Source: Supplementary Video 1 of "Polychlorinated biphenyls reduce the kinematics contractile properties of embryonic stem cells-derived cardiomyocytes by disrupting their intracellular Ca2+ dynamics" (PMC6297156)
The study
The authors differentiate mouse embryonic stem cells (R1 line) through embryoid bodies into perinatal-like cardiomyocytes, which form connected sheets that beat spontaneously (beating syncytia). They test whether 24 h exposure to Aroclor 1254, a mixture of polychlorinated biphenyls, at 1 or 2 µg/ml affects contraction and calcium handling.

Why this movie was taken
It is the control (CTR) of a set of three (control, 1 µg/ml, 2 µg/ml). Embryoid bodies were plated on gelatin-coated glass-bottom dishes on day 5 and cultured to day 15; controls then received vehicle only (0.01% DMSO) for 24 h. The video was recorded in a Nikon BioStation IM at 37 °C and 5% CO2 with screen-capture software. It is a single greyscale transmitted-light view (phase-contrast-like), with no fluorescent marker, so brightness does not report calcium. Movement in such videos was tracked to calculate beat frequency, contraction velocity, force and kinetic energy. No clock or scale bar is visible; frame interval and scale are not stated, and many frames are duplicates.

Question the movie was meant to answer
How does an unexposed syncytium move: how often, how fast, how far and how regularly, and in which parts of the field?

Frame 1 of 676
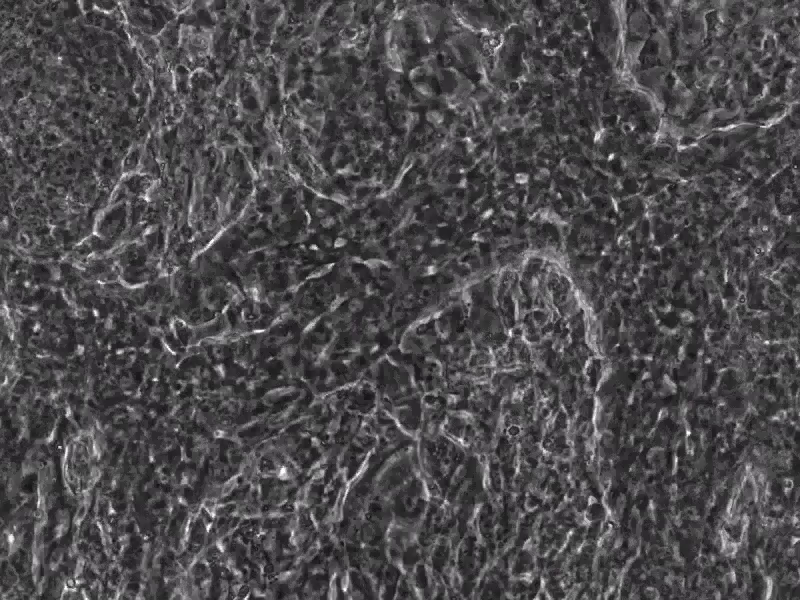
The culture is a mouse stem-cell-derived tissue about 16 days into differentiation, in which cells have spread from embryoid bodies and merged into one continuous layer. Dense, tightly packed cells fill the field without gaps, crossed by bright ridges and curved bands that are probably folds, elongated cells or thicker borders between outgrowths; toward the lower edge many cells lie roughly parallel. Without a marker, cardiomyocytes cannot be told from the fibroblast-like, endothelial or smooth-muscle cells that embryoid bodies usually also produce.

In such syncytia, pacemaker-like cells depolarise spontaneously and gap junctions carry the action potential to their neighbours. Calcium entering through L-type channels triggers further release from the sarcoplasmic reticulum, myofilaments shorten, and the tissue relaxes as SERCA and the sodium-calcium exchanger clear the calcium. Adhesion junctions pass the force on, so non-contractile cells can be dragged passively.

This vehicle-treated sheet sets the baseline of rate, speed, extent and regularity against which Aroclor 1254 is judged. At this moment the layer looks intact and confluent, with only a few small round bodies, perhaps debris or dead cells. A single frame cannot show whether it is contracting or at rest; the arched band and ridges will serve as landmarks for displacement.

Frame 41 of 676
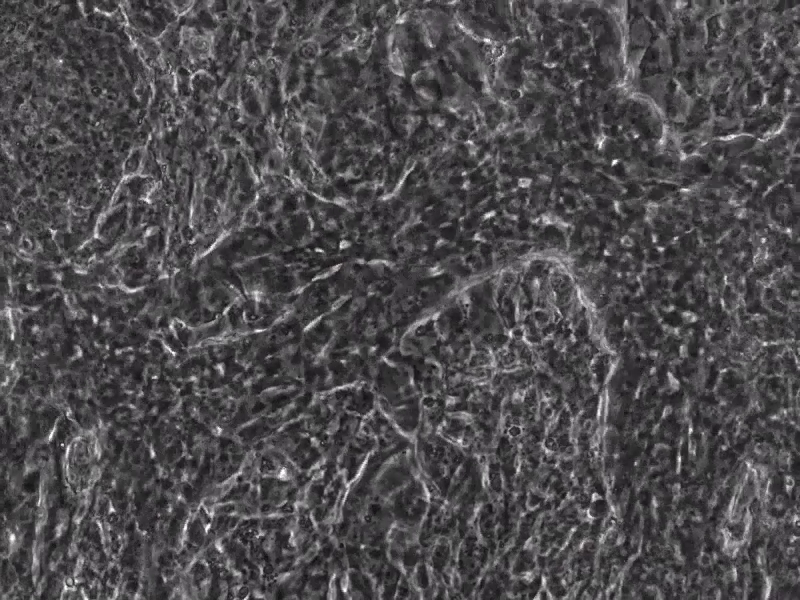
The syncytium is already beating regularly: before the contraction at frame 41 it twitches near frames 13, 19, 27 and 35, six to eight frames apart, and returns to rest each time. A faint shift near frame 5 is probably an earlier beat. Each twitch rises and recoils within about four frames, as expected when an action potential releases calcium across many coupled cells and the calcium is then cleared quickly.

The pull is uneven. At frame 41 the arch's right limb moves outward and the upper-right border is drawn down, so the tissue above and to the right of the arch converges, losing roughly a tenth of its local area. Those cells are the probable site of strongest shortening. The tissue just inside the arch widens and is probably stretched passively. The left half moves less but is not still: at frame 35 the lower-left cells have shifted while the right side is nearly at rest, which suggests that regions shorten at different moments of a beat.

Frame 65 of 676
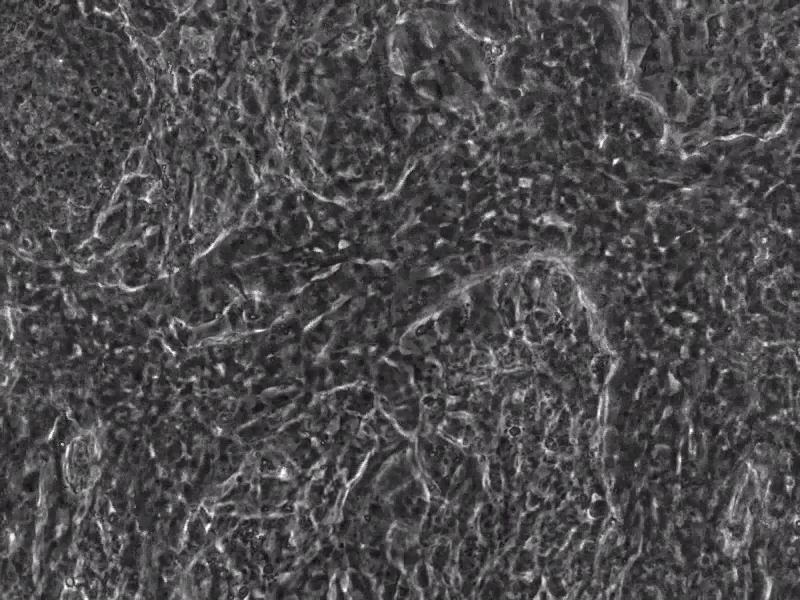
The syncytium keeps an even beat, with twitches at frames 49, 57 and 65, eight frames apart, and rest between them. The recurring pattern of movement suggests the same coupled cells are recruited each time. Recoil within a few frames implies quick calcium clearance, with stretched bands and matrix probably helping to restore length.

The three beats look different mainly because each is caught at another moment. At 49 the upper-right border is pulled straight down and the left half is displaced too; at 65 the border lies further outward and the left half less far from rest; at 57 only the right side is displaced, outward and by a smaller amount. Frame 43, just after the peak at 41, looks like 57, so this small outward shift is probably the end of a twitch, when the left has already relaxed and the right is still letting go. Fine strands right of the arch blur during full shortening, which supports the tissue there thickening or tilting as it converges.

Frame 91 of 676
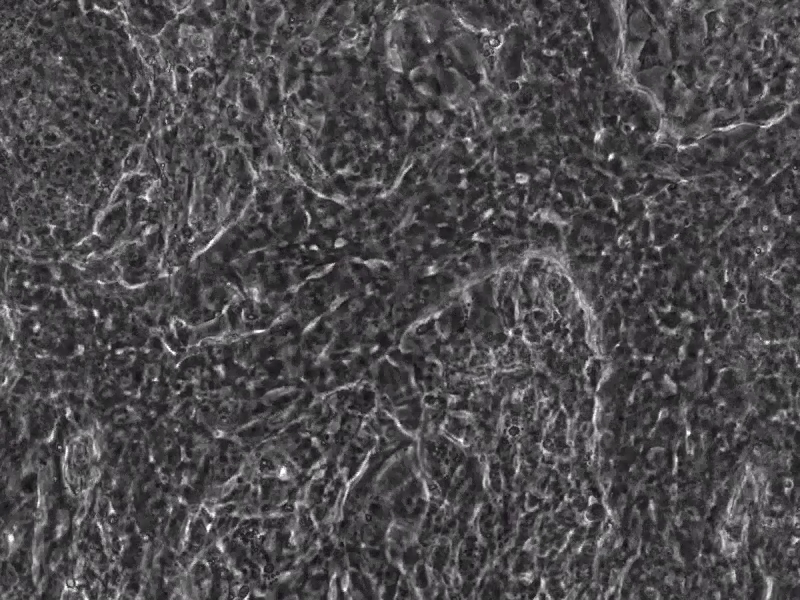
The syncytium continues at the same pace: after frame 65 it twitches faintly near 71, then strongly at 79 and 87, seven to eight frames apart, and is relaxed again at 91. Shortening and recoil fit within about four frames each time, so these are brief twitches without contracture, and the tissue spends about half of each cycle at rest.

At 79 and 87 the border and the arch's right limb again close on the tissue between them. The border is further outward and less far down at 87 than at 79, and the left half is nearer rest, so frame 87 was probably caught a little later in its twitch; a weaker beat is not needed. At 71 only the lower-left cells have shifted, slightly downward, while the right side is almost still. Like frame 35, this looks like the very start of a beat. The steady interval points to a pacemaker that fires regularly.

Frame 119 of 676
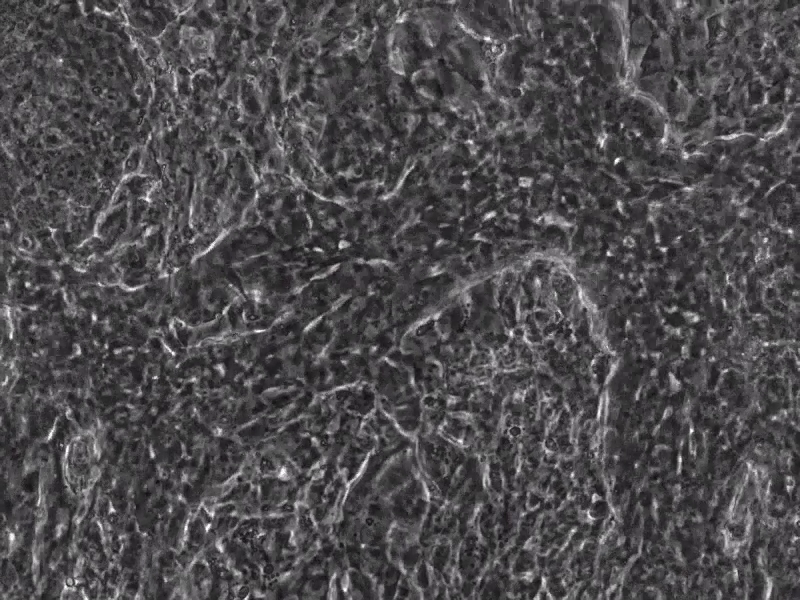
The syncytium goes on beating at frames 95, 103, 111 and 119, about eight frames apart, without a pause. The lower-left cells appear to lead. At 117 they have moved downward while the right side hardly has; two frames later the upper-right border is drawn down and outward, the arch's right limb has swung outward and the strands between blur, while the lower-left cells have already recoiled slightly past rest.

Frame 95 probably shows the stage between. The border and the cells above the arch are drawn inward, toward the lower left, and the left half is displaced as much as the right. An action potential spreading rightward through gap junctions would give this order. Regions that turn excitation into shortening at different speeds could also do it: in human stem-cell-derived cardiomyocyte sheets, the order of contraction does not always match the order of excitation (PMC7511828). Because the left moves before the right pulls, its movement cannot be only passive drag from the right patch.

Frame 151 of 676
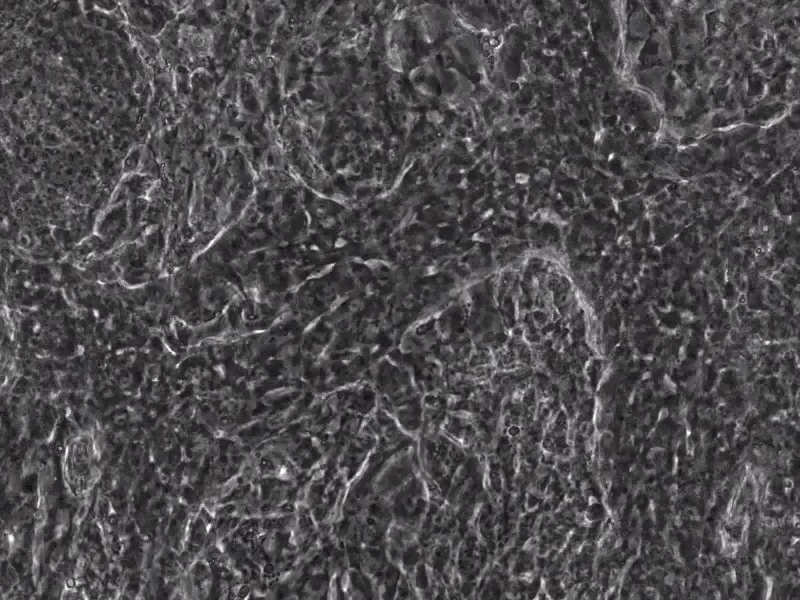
The syncytium completes the frame 119 twitch by 121 and beats again at 133, 141 and 149. Relaxation therefore takes two frames or fewer in that beat. Cross-bridges probably let go as SERCA and the sodium-calcium exchanger lower calcium, and the stretched matrix helps pull the patch back.

No clear beat is seen near frame 126, but 119 to 133 is close to twice the usual interval, and a twitch this short can fall between views, so a skipped beat is unlikely. The small outward shift at 141, with the left half at rest, matches the end of a twitch and falls on the rhythm, so it counts as a beat caught late. At 147 the lower-left cells move down and the tissue above the arch is drawn toward them; by 149 the left has nearly recoiled and the right patch is fully shortened; by 151 all is at rest. This repeats the left-to-right order seen at 117 to 119. Landmarks return to the same places, with no sign of residual tension.

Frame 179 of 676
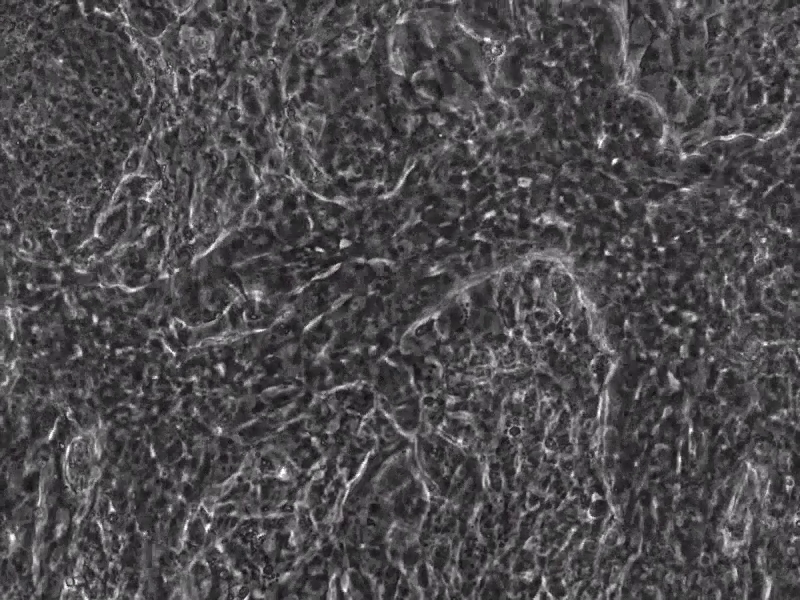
The syncytium keeps its rhythm through beats at frames 163, 171 and 179. The step from 149 to 163 is about twice the usual interval, so a beat near 156 probably fell between views.

The beat near 171 shows how easily that happens. At 169 the lower-left cells have just begun to shift; at 171 only a small outward displacement remains on the right, so the full shortening came and went between two views. At 163 the border and the arch's right limb are displaced outward with the left nearly at rest, a late stage. At 179 the border and nearby small bodies are drawn down, the arch limb is far outward and the strands blur, close to full shortening. The left half is also displaced, by less than half as much. These stages fit one stereotyped twitch, so differences in size between views say little about force. Activation stays rapid, and the resting positions are unchanged, which argues against residual tension or the patch tearing loose.

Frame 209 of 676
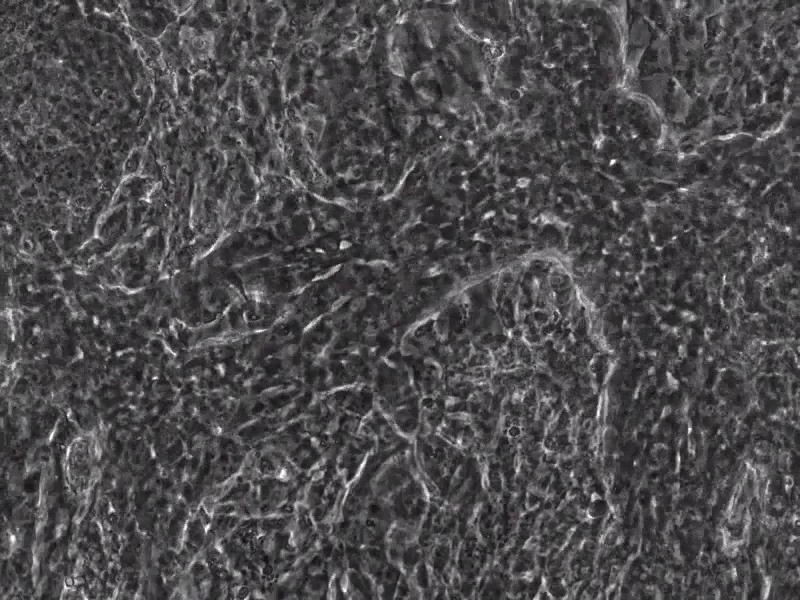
The syncytium beats at frames 193, 201 and 209, eight frames apart, and a faint shift on the right near 185 to 187 probably marks the edge of one more. With that beat included, the interval from 179 stays at seven to eight frames, so the pacemaker is firing steadily.

The three clear beats were caught at different moments. At 193 the border is down and outward, with the arch's right limb far outward; at 201 the same outward shift is smaller, with the left half almost at rest; at 209 the border is pulled nearly straight down, the right-edge bodies move toward the arch and the left half is displaced by about two-fifths to a half as much as the right. Strands right of the arch blur and then sharpen again at rest. The recurring sequence suggests that action potentials recruit the same coupled cells each time, with similar calcium release and force.

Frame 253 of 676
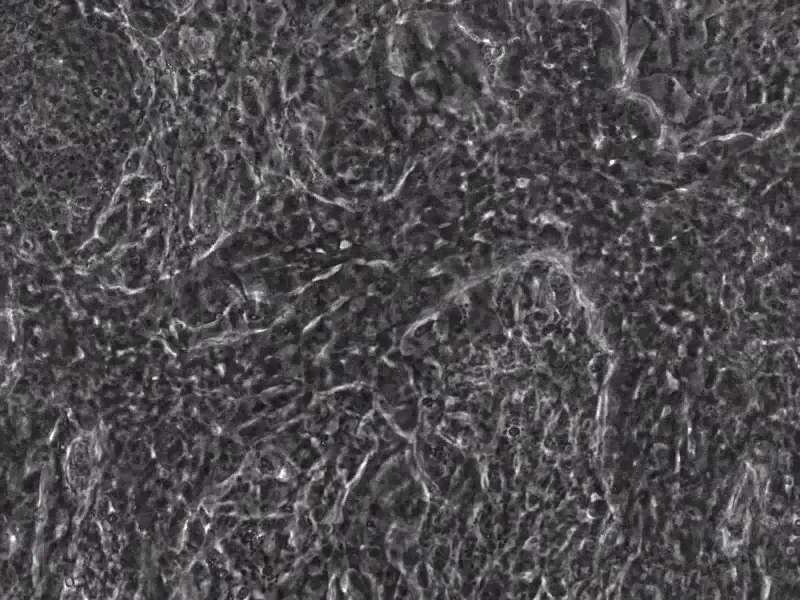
The syncytium beats at frames 223, 231, 239 and 253, and faint shifts on the right near 217 and 247 probably mark the edges of two more. With those included the interval remains seven to eight frames, so the rests seen at 238 and 246 are ordinary diastole between beats.

The beats at 223 and 239 are almost identical: the border moves down and slightly inward, the right-edge bodies move toward the arch and the left half is displaced as well. Because two beats sampled at the same moment match so closely, calcium release and force probably vary little from beat to beat. At 231 the border and the arch's right limb shift outward with less descent, and the left half is nearly at rest. This late pattern suggests that the right side still holds tension after the left has let go. At 253 the patch is again close to full shortening, with the strands blurred and the tissue above and right of the arch converging by roughly a tenth of its area.

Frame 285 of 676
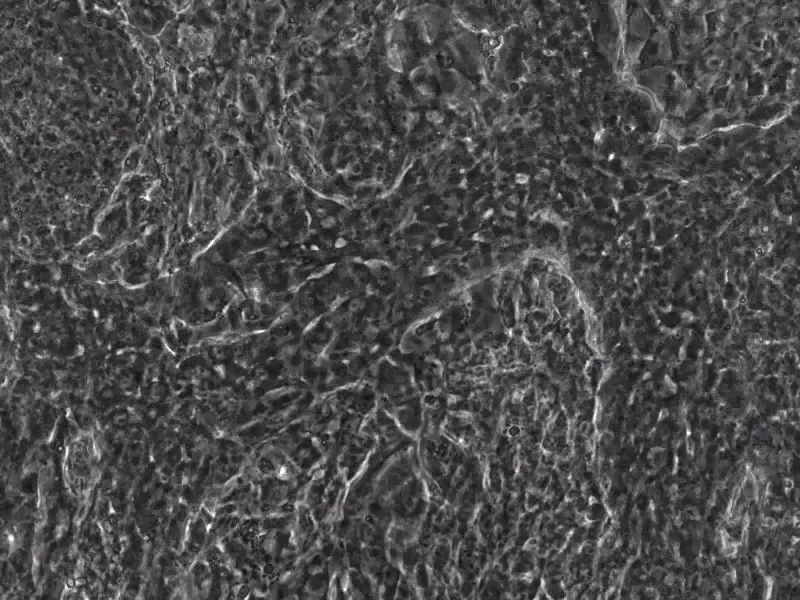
The syncytium lets go of the frame 253 twitch within two frames, beats again at 261, 269 and 283, and shows a brief shift on the right at 277, probably the edge of another beat. The spacing is still six to eight frames. Rest at 264, 274 and 285 falls between these beats, so the pacemaker shows no pause.

At 269 and 283 the border is drawn down and slightly inward and the left half moves with it; at 261 the border and the arch's right limb lie outward and the left has mostly recoiled. The long strands blur in each. At 283 the convergence is as strong above the arch as at full shortening elsewhere, but still building to its right, which fits a contraction that reaches the far right last. Strands and borders then return to their earlier resting places, so calcium is probably cleared quickly enough to leave no residual tension even at this short interval.

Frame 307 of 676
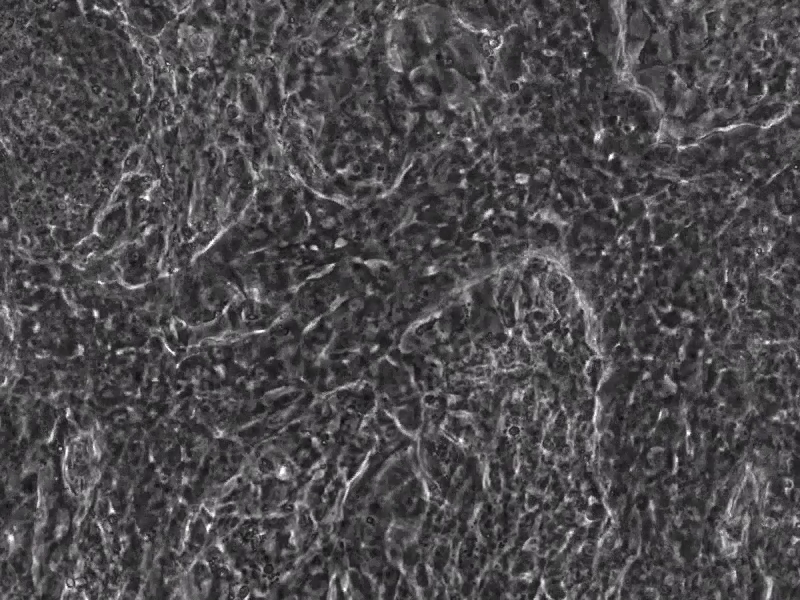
The syncytium beats three times in this stretch, at frames 291, 298 and 305, with rest between and again at 307. The interval is still about seven frames.

The middle beat gives a clear view of the order. At 295 the whole layer is at rest. At 297 the cells at the left edge and lower left have moved downward, and the tissue above the arch is drawn toward them, while the right patch is nearly still and very slightly widened. At 299 the right patch has shortened strongly, with the border and arch limb displaced outward, and the left is almost back. At 301 everything rests. Contraction therefore sweeps from the lower left toward the right, and the left cells begin to lengthen while the right ones shorten. Conduction through gap junctions from a pacemaker at or beyond the lower-left edge would explain this, although regional delays between excitation and shortening could add to it. Between beats the patch shows no creeping shortening, consistent with low diastolic calcium.

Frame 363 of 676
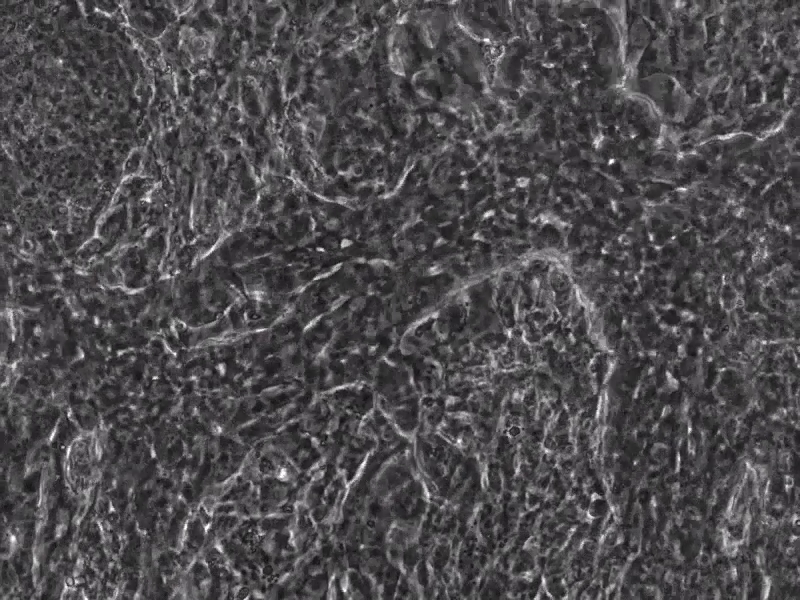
The syncytium beats steadily throughout: movements at frames 319, 326, 333, 341, 349, 355 and 363, plus a faint one near 313, make eight beats in 56 frames, about seven frames apart.

Frames 333 and 335 place the outward shift in the cycle. At 331 the tissue rests. At 333 the upper-right border and the cells above the arch are pulled inward and down, and the left half is displaced as much as the right. At 335 the left is nearly back at rest and the border lies outward; by 337 all is still. The outward shift is thus the late stage, when the right patch is still short and the neighbours on its left have relaxed and give way. A weaker beat is not needed to explain it.

At 341 and 355 the beats were caught early, at 319 and 349 late. At 363 the border is drawn down, the arch's right limb moves outward and the strands blur, full shortening again. These views all fit one repeated cycle.

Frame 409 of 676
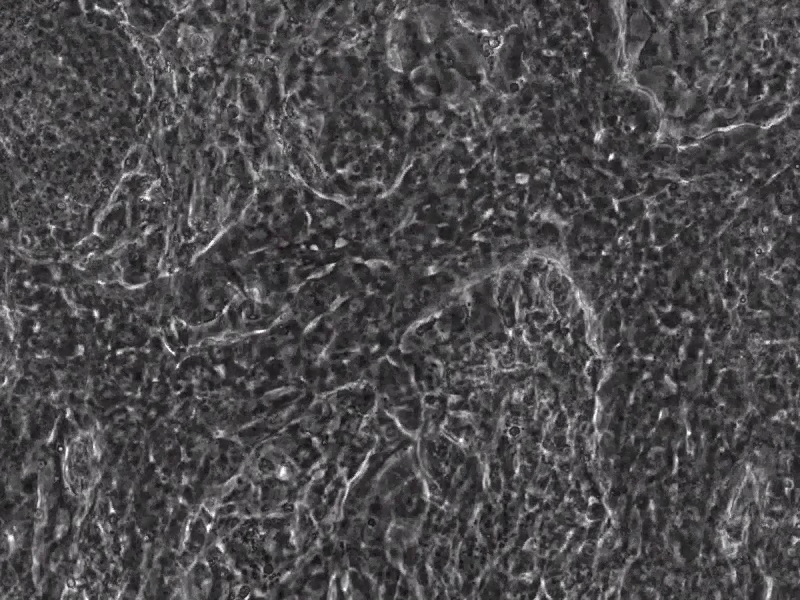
The syncytium beats again at frames 370, 377, 385, 391, 399 and 407, still about seven frames apart, and is at rest at 409.

The movement at 371 is a beat of its own. The tissue is back at rest by 367 after the frame 363 contraction; at 369 the left edge and lower-left cells have moved down while the right is almost still, and at 371 the right patch is shortened and shifted outward while the left has recoiled. Frame 385 repeats the stage seen at 371 almost exactly. At 377 only a slight shift on the left is seen, as expected at the very start of a twitch. At 391 and 407 the border is pulled straight down and the left half moves too, near full shortening.

The left cells lead again and then recoil, so they behave like contractile tissue activated early rather than a passive margin. Full recovery to the same resting outlines argues against residual tension.

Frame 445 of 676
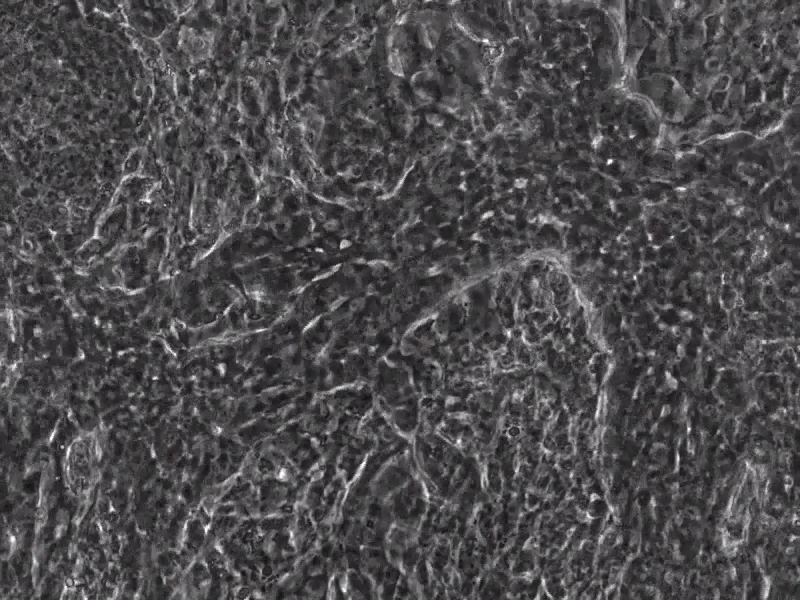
The syncytium beats at frames 415, 430, 437 and 445, and faint shifts at 419 to 423 probably mark one more, so the interval holds at seven to eight frames and there is no long diastole.

At 415 only the right side is displaced, slightly outward, the end of a twitch. At 429 the left-edge cells have moved down and the tissue above the arch is drawn toward the lower left, with the far right still quiet; at 431 the right patch is shortened and outward and the left has recoiled. Frame 437 shows the same early stage as 429. At 445 the border is pulled down, the arch's right limb moves outward and the oblique strands nearly vanish. The left half is displaced as well, by less than half as far as the right.

The repeated left-then-right order suggests that the same site starts each beat. Because resting outlines do not drift, loss of attachment or growing tension is unlikely.

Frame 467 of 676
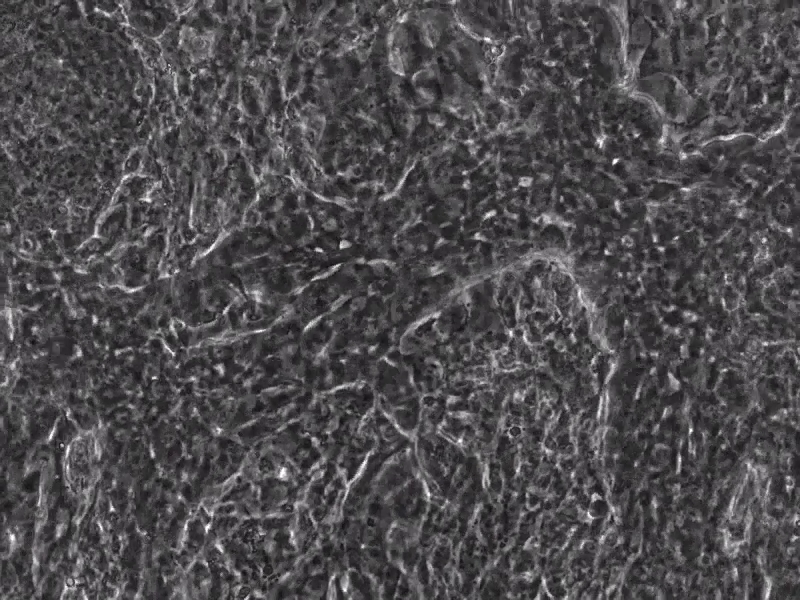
The syncytium lets go of the frame 445 contraction within two frames, then beats near 451, 458 and 467. The intervals are about six, seven and nine frames, so the rhythm continues, with a scatter that uneven capture could produce.

At 451 the left edge and lower-left cells have shifted downward while the upper-right border and strands are still near rest; at 457 to 459 the lower left shows a fainter version of the same shift. Both look like the onset of a twitch whose main shortening fell between views. At 467 the border is drawn down and outward, the arch's right limb is far outward and the strands partly blur. This stage comes just after the straight-down pull seen at 445, as the left begins to let go.

Onset is again visible only on the left, which supports a consistent starting side. Calcium is probably cleared well before each next action potential, since all outlines return to rest between beats.

